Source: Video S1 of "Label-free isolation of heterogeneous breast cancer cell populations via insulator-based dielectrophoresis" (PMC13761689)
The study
The authors build a continuous-flow microfluidic chip for handling cells without labels by insulator-based dielectrophoresis. Triangular insulating PDMS structures on the sidewalls of a narrow constriction (50 µm wide, channel 120 µm high) make an applied AC electric field non-uniform. Sheath flow (10 µL/min) focuses the sample stream (5 µL/min) before it enters the constriction.

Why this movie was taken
It shows a 1:1 mixture of two human breast cancer cell lines in the dielectrophoresis region with the field on (label: EF is ON; the paper's operating condition is 210 V RMS, 8 kHz). A separate movie shows field off. Green: MDA-MB-231 cells (mesenchymal-like) expressing LifeAct-GFP. Red: MCF-7 cells (epithelial-like) expressing cytoplasmic mCherry. Single merged view, 10× objective; the toothed constriction at left opens into a wider channel, and flow runs left to right. Cells may be out of focus. No clock is printed; the paper gives about 1.4 s between frames of one channel for two-channel recordings, but the timing of this file is not confirmed. Scale bar 100 µm.

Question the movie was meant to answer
With the field on, where do the green and red cells travel in and beyond the constriction, and do the two lines differ?

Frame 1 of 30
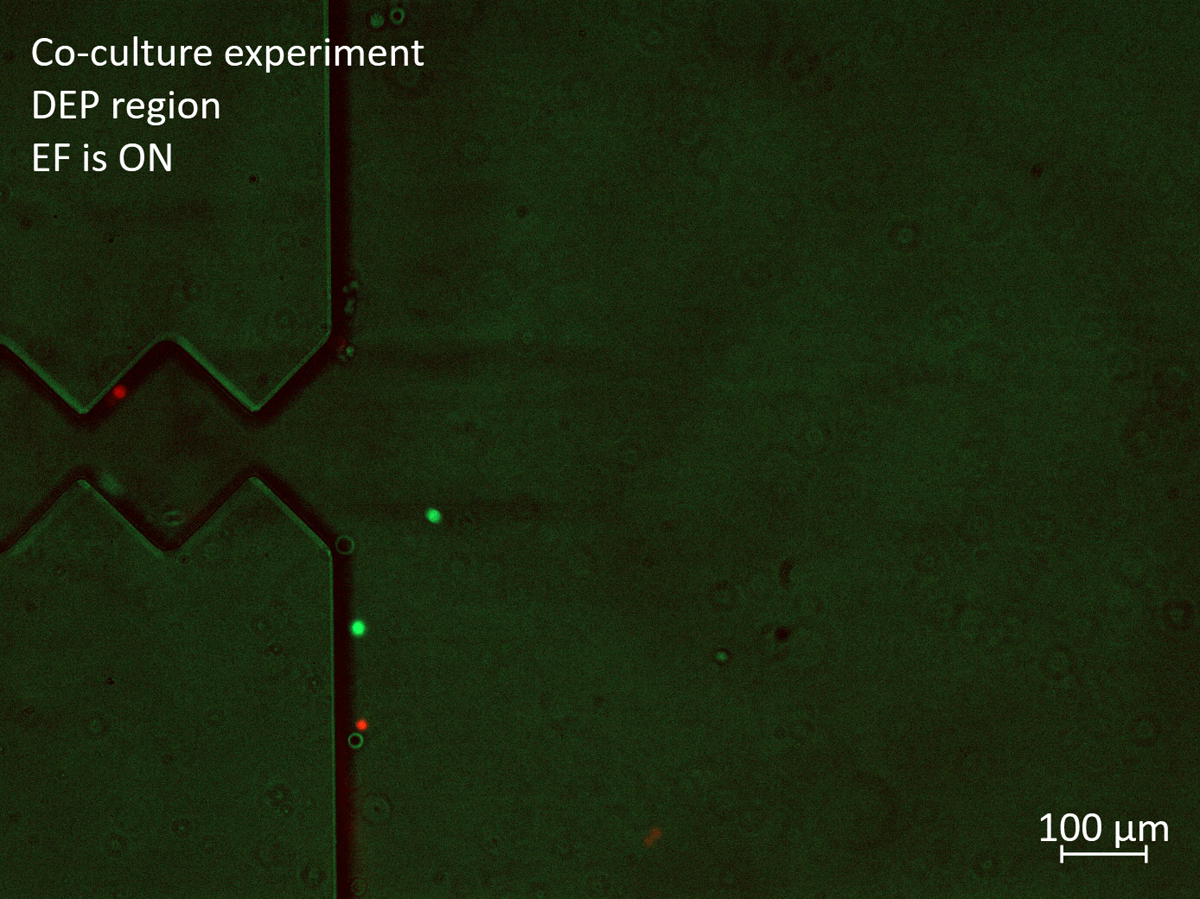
Suspended MDA-MB-231 and MCF-7 cells, rounded up and no longer adherent, are being carried by flow through a toothed constriction where an AC field is concentrated at the insulating tips. A polarised cell in a non-uniform field feels a net force. In other work, cells are pushed away from strong field below a crossover frequency, where the intact membrane shields the conductive cytoplasm, and pulled toward strong field above it. That crossover depends on the conductivity of the medium, cell size and membrane area, and the folded membranes of tumour cells lower it (PMC3980488). At 8 kHz either sign is therefore possible, and the medium's conductivity, which is not given here, matters most. LifeAct-GFP and mCherry only identify the lines; they do not report polarisation.

The field is already on. Inside the constriction, an MCF-7 cell lies against one sidewall just past a tooth tip, and a dim, defocused MDA-MB-231 cell sits past the opposite tip. Beyond the outlet, one MDA-MB-231 cell is about 80 µm off the midline on that second side; another, and an MCF-7 cell, lie along the end wall there, and a dim MCF-7 pair is farther out on the same side. Unlabelled rings may be non-expressing cells or debris. So few cells, in one frame, cannot distinguish deflection, trapping or passage, especially if the two channels were captured at different moments.

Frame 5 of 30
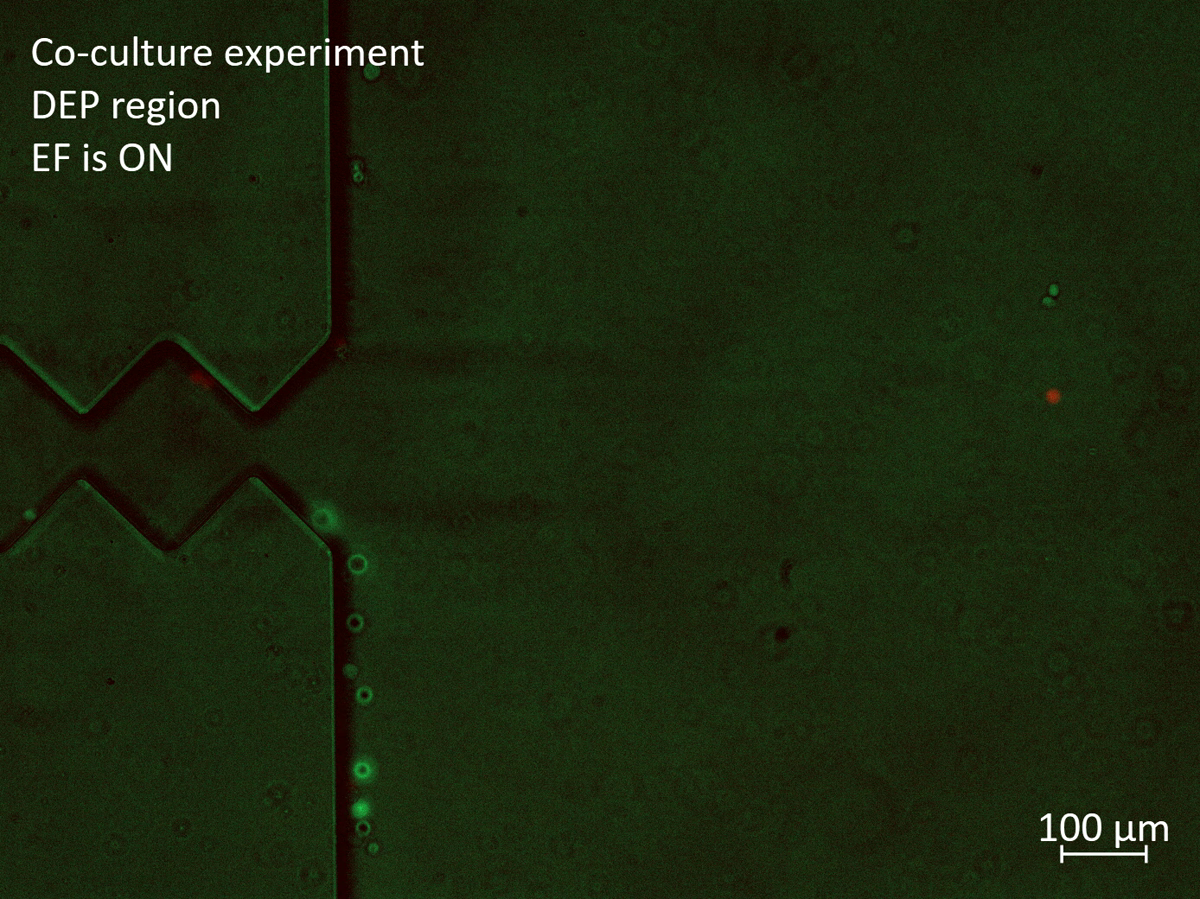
MDA-MB-231 cells are leaving mainly along one sidewall, while MCF-7 cells take more varied paths. LifeAct-GFP cells repeatedly occupy the recesses on that side, round the outlet corner and line the end wall beyond it, where unlabelled cells or debris also gather. MCF-7 cells appear against the opposite sidewall, along both end walls and near mid-channel; one left the throat on the axis so fast that it smeared into a streak, and another is now far downstream near the midline. The split is therefore a bias: some MCF-7 cells share the MDA-MB-231 route, and at least one MDA-MB-231 cell travelled well off the wall.

The wall route itself is probably the field's work. In the matched field-off movie, both lines leave as one narrow jet displaced toward this same side, and none touches a recess or an end wall. Attraction toward the strong field at the toothed sidewalls would bring cells of either line onto wall-hugging streamlines, which fan out sharply at the outlet, while the off-centre jet would decide which wall is reached more often. Repulsion from the tips should instead keep cells near the middle of the throat. The end-wall cells keep changing, which favours slow transport over sticking.

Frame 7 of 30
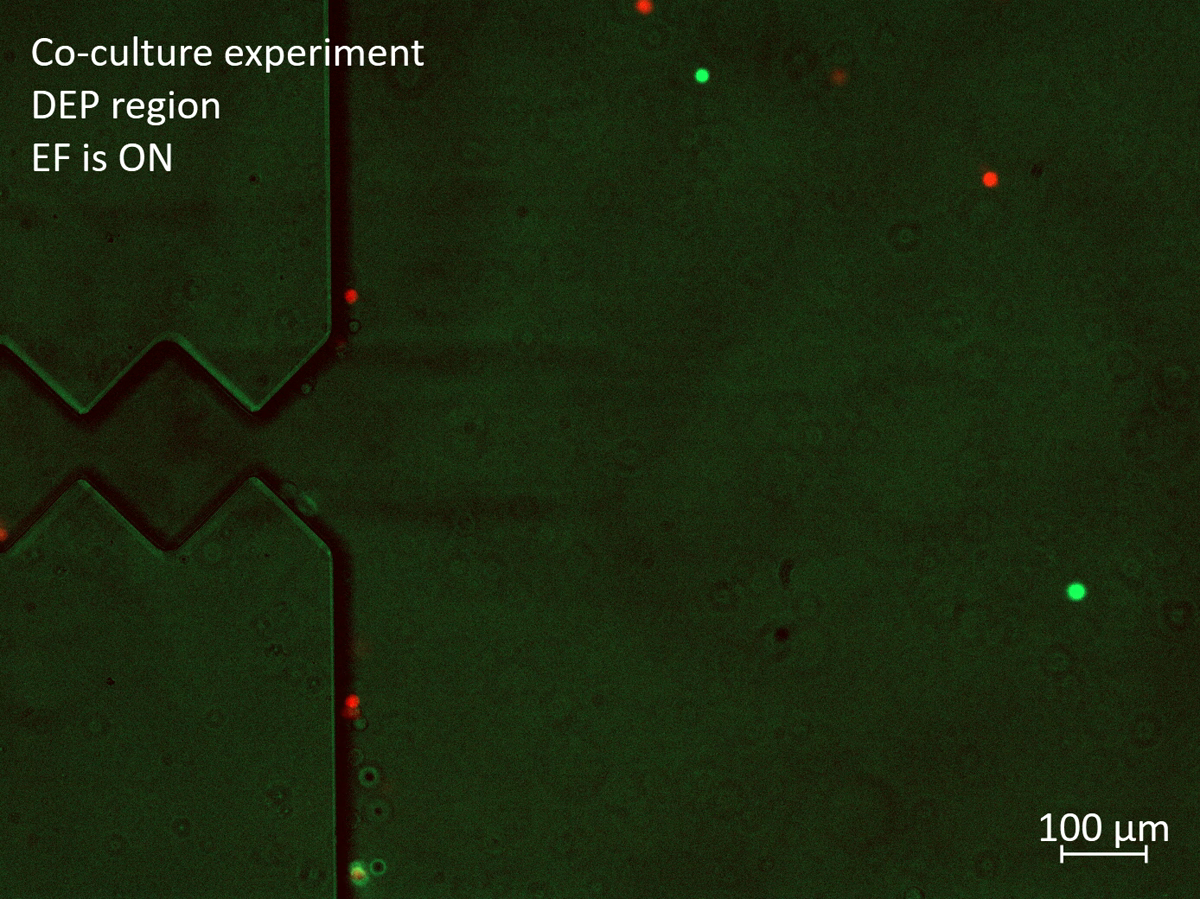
The MDA-MB-231 bias toward one sidewall weakens here, because both lines now use both sides. MCF-7 cells passed along both sidewalls of the constriction, and they now line the end wall that MDA-MB-231 cells had favoured, where one spot carries both labels, probably adjacent cells. Two bright MDA-MB-231 cells are far out in the open channel, on opposite sides of the midline. The three MCF-7 cells out there all lie on the other side, a hint of preference but too few to count on.

Many rings on that end wall are transmitted-light outlines, so only the filled, bright ones are secure MDA-MB-231 cells. Even counting those alone, every one through frame 5 was on the favoured side, so the bias was real in those frames but is not absolute.

The stated flow rates imply speeds of tens of mm/s in the throat, so each frame mostly samples new cells, and variation in entry position and size could blur any dielectrophoretic difference. Cells on the end walls are also replaced, which again argues against lasting adhesion.

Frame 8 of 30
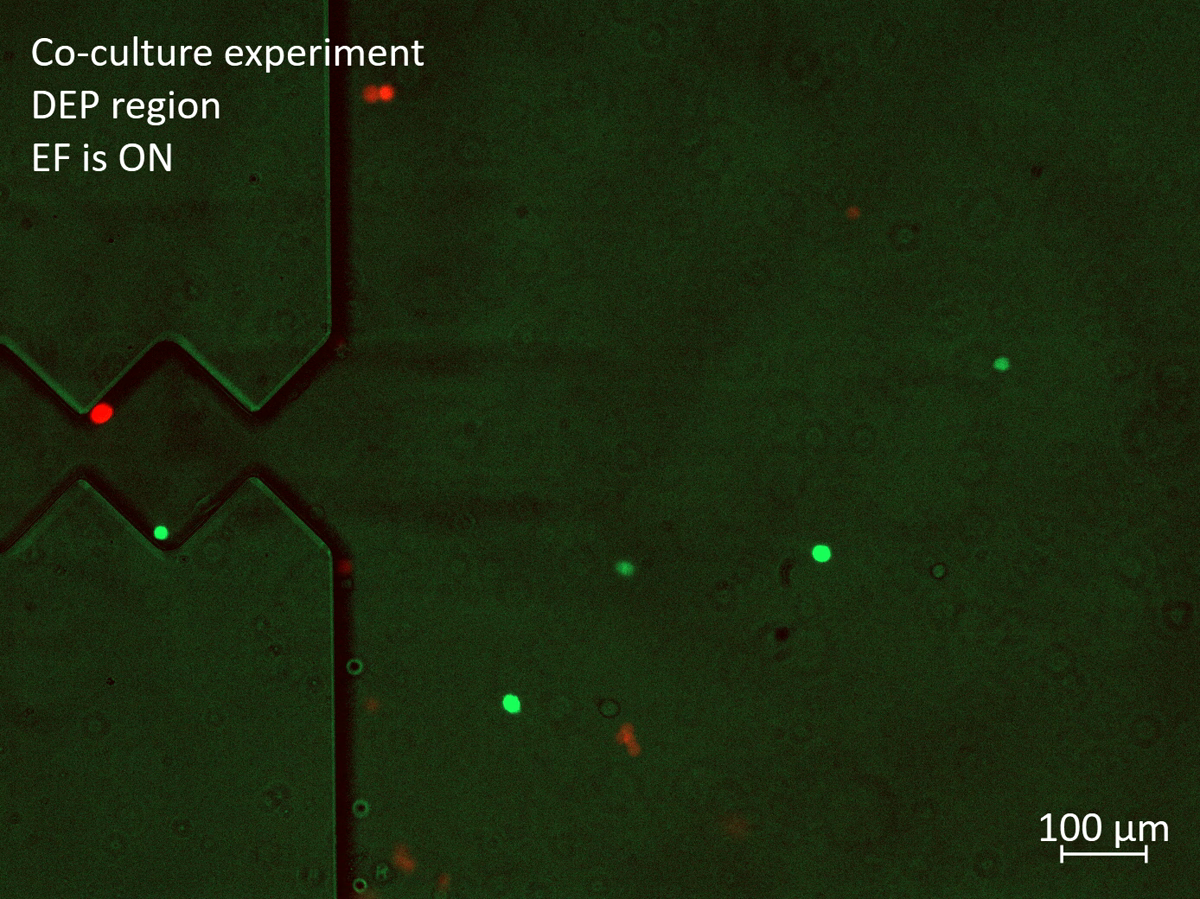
More MDA-MB-231 cells than before are crossing the open channel well away from the walls. Of four there, three lie about 90–140 µm from the axis, on both sides, and one is nearly 300 µm off it. MCF-7 cells lie mostly farther out, along the end walls or flanking the jet on both sides, so in this frame the lines differ less in side than in distance from the midline. The two near-axis MDA-MB-231 cells on the lower side lie where cells also travel in the matched field-off movie, so they probably passed mid-stream with little deflection. The one-sided MDA-MB-231 bias is therefore not absolute.

In the constriction, an MCF-7 cell sits just past a tooth tip and an MDA-MB-231 cell deep in the opposite recess. Both arrived since the last frame and are sharp, whereas a faster cell smeared earlier, so both are probably slow or briefly held. Both also touch the sidewall, so tip and recess may be two stages of one wall-following path; one cell of each cannot show a difference in force between the lines.

Some MCF-7 cells appear paired or clumped, perhaps from incomplete dissociation of epithelial-like cells. Because dielectrophoretic force scales with volume, clumps could be deflected more than single cells.

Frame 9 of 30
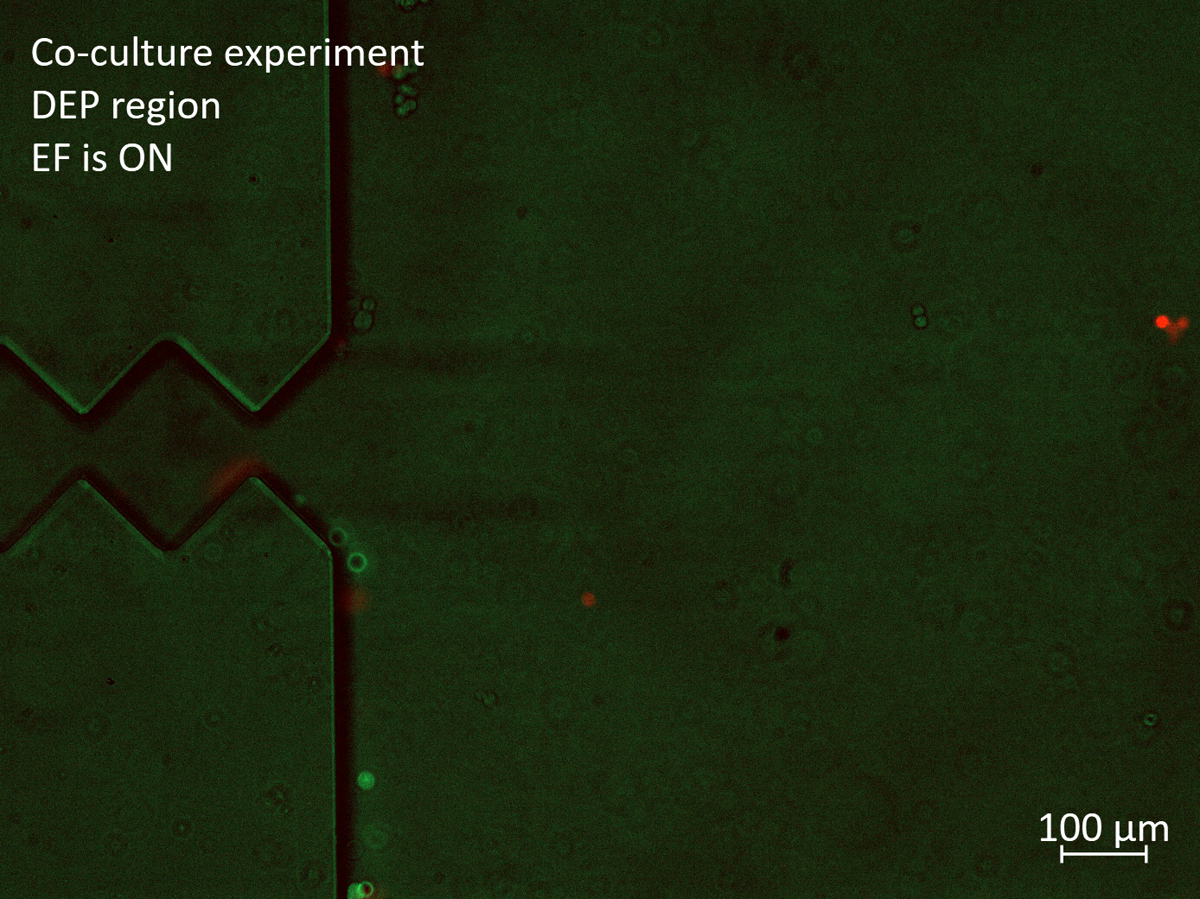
The spread-from-midline pattern I suggested last frame does not hold. The only MCF-7 cells in the open channel, a dim single cell and a cluster of about three far downstream, lie moderately off the axis on opposite sides, while the clearly filled MDA-MB-231 cells hug the end wall they favoured early on. The small clump so near the axis also weakens my guess that clumping drives strong deflection.

Both cells in the constriction have gone, so neither was trapped for long. An MCF-7 cell now smears around the last tooth tip on the MDA-MB-231 side, following the wall out of the recess. It was moving fast through the strongest field, so any dielectrophoretic force there was too weak to stop it against drag, though it could still have nudged the cell across streamlines. That wall-following path probably feeds the end wall, which would explain why both lines turn up there. Lineage alone still does not predict the route.

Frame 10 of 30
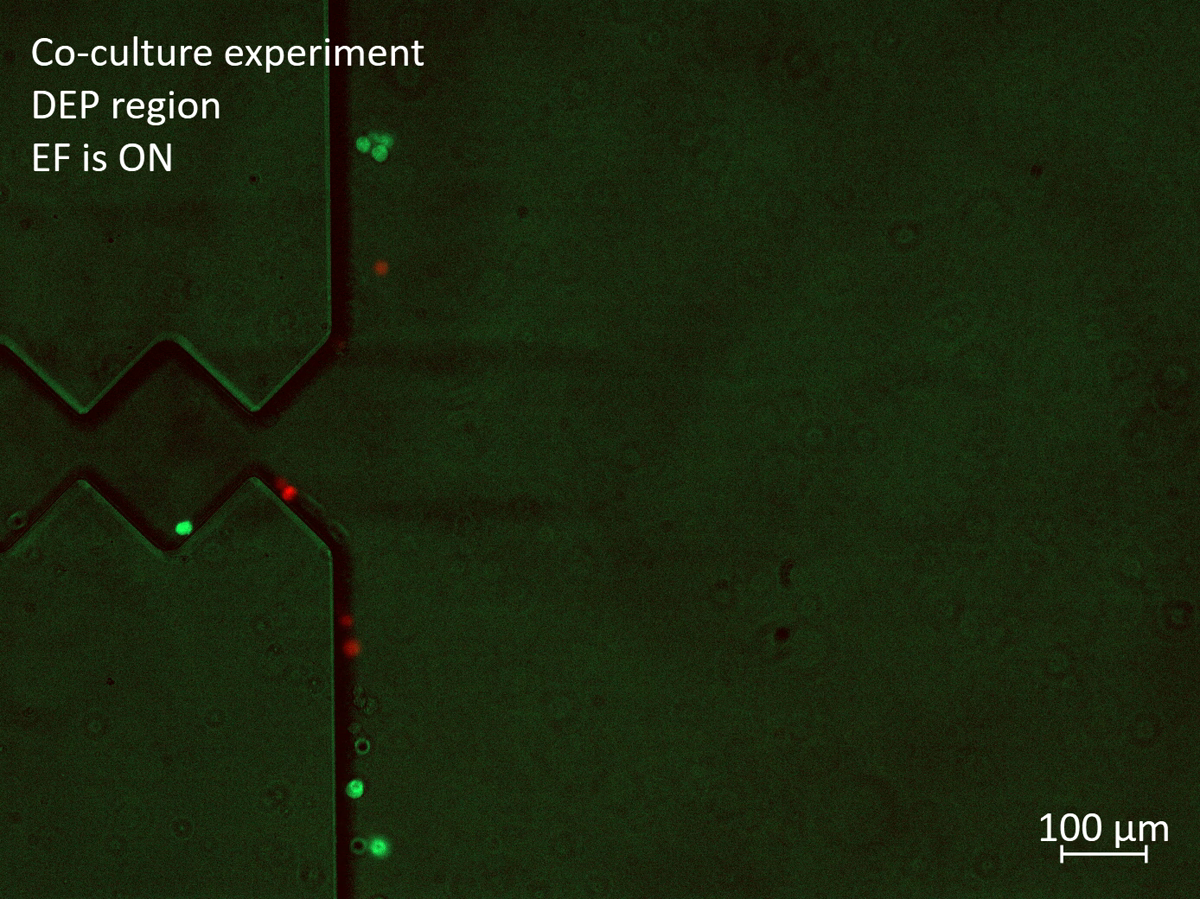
Cells of both lines are now riding the walls together: every clearly labelled cell is in the constriction or beside an end wall, with none in the open channel. MCF-7 and MDA-MB-231 cells occur along both end walls, so lineage still does not assign a side. Snapshots favour slow near-wall cells, but this is not just missed fast cells: the matched field-off movie, at the same site, shows both lines in the open channel and none along the walls.

On one sidewall, a sharp MCF-7 cell, probably with a dimmer partner, lies just past the last tip, while an MDA-MB-231 cell sits against the wall in the recess upstream. This repeats the tip-versus-recess placement seen earlier, now on the same side. With the field off neither place held a labelled cell, so slow flow there can keep cells but does not bring them in. Attraction toward the toothed wall, then slow wall-following, explains both positions without a different force on each line.

A cluster of about three MDA-MB-231 cells beside the opposite end wall shows that clumping, which I linked earlier to MCF-7's epithelial-like character, is not unique to that line.

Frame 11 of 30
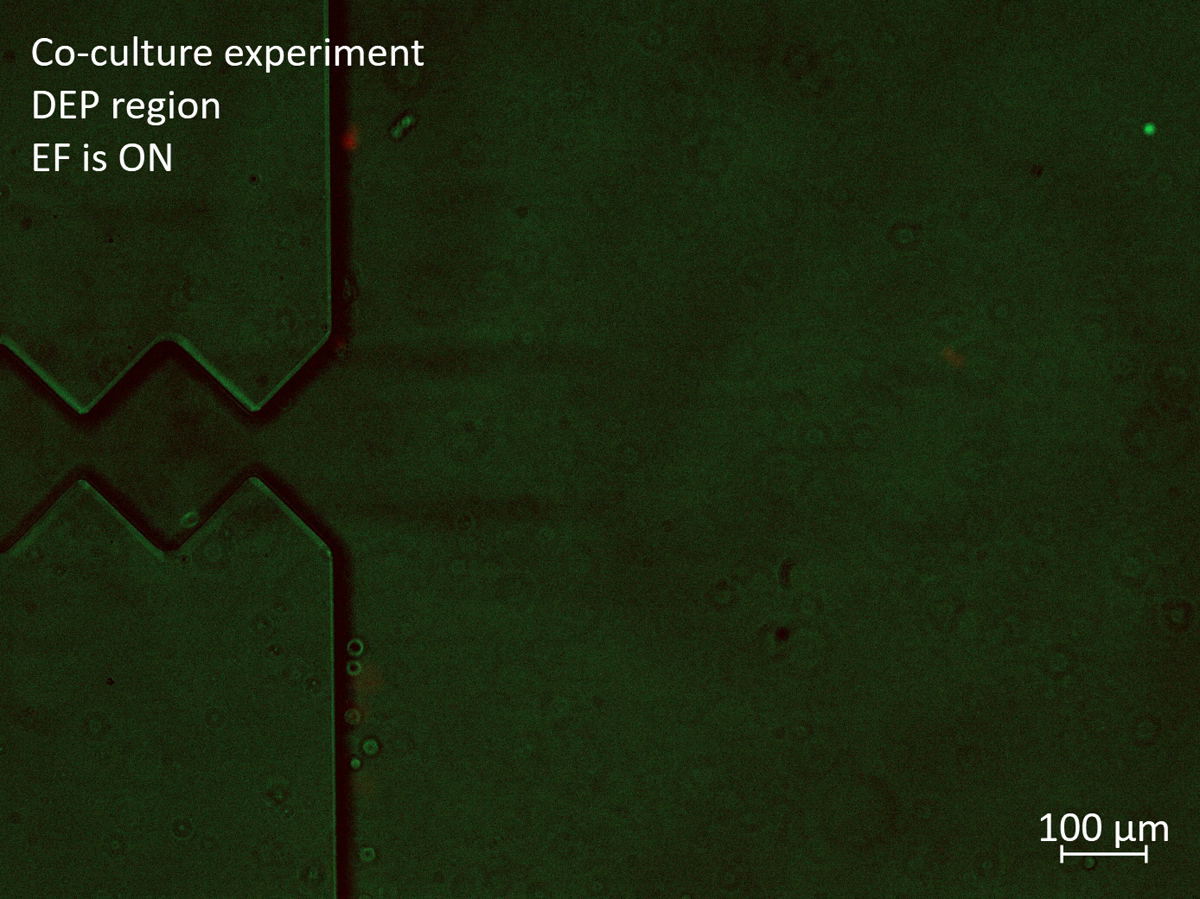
The recess is receiving more than one kind of cell, which weakens my reading of tip versus recess as a difference between the lines. The MDA-MB-231 cell seen there has gone, and a cell-sized outline without visible GFP now sits against the wall in nearly the same place. A pull toward the toothed wall common to many cells, followed by slow flow in the recess, explains this better than a force specific to MDA-MB-231 cells. The MCF-7 cell past the tip has also left, so neither was permanently trapped.

Downstream, a compact MDA-MB-231 cell travels well off the axis while a faint MCF-7 cell stays closer to it, on the same side, again contradicting the spread I proposed at frame 8. The MDA-MB-231 cluster has left the end wall, where a defocused MCF-7 cell and a weakly bright pair now lie.

Unfilled outlines dominate the opposite end wall beside dim mCherry haze. Besides non-expressing cells or debris, some could be MCF-7 cells in transmitted light, displaced from their mCherry signal if channels were captured sequentially.

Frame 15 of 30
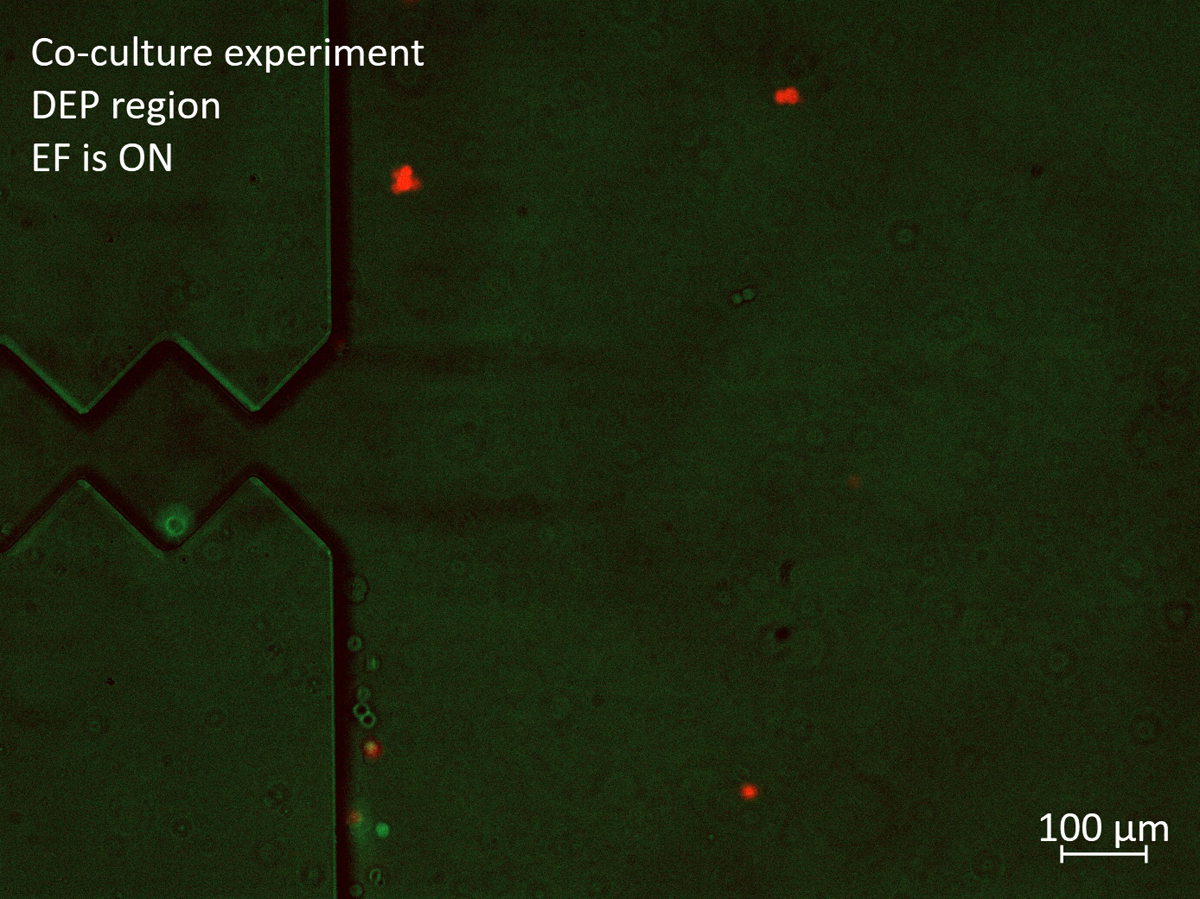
MCF-7 cells are now leaving as compact groups that travel well off the axis on both sides. A clump of about four and a doublet cross one half of the open channel, after two doublets passed through the other half. This partly revives the clumping idea I weakened at frame 9: dielectrophoretic force grows faster with size than drag, so groups should shift farther. Yet a lone MCF-7 cell lies as far out, and a dim one sits near the axis, so clumping is neither required nor proven. Retained E-cadherin contacts probably hold these groups together.

MDA-MB-231 cells appeared mostly singly along the lower end wall; one crossed the open channel closer to the axis than the doublets beside it. A defocused MDA-MB-231 cell now occupies the lower recess, but an MCF-7 cell briefly used the opposite one, so recesses hold both lines. On the end wall, mCherry overlaps a cell outline, supporting the idea that some outlines are MCF-7 cells, although neighbouring cells could also overlap.

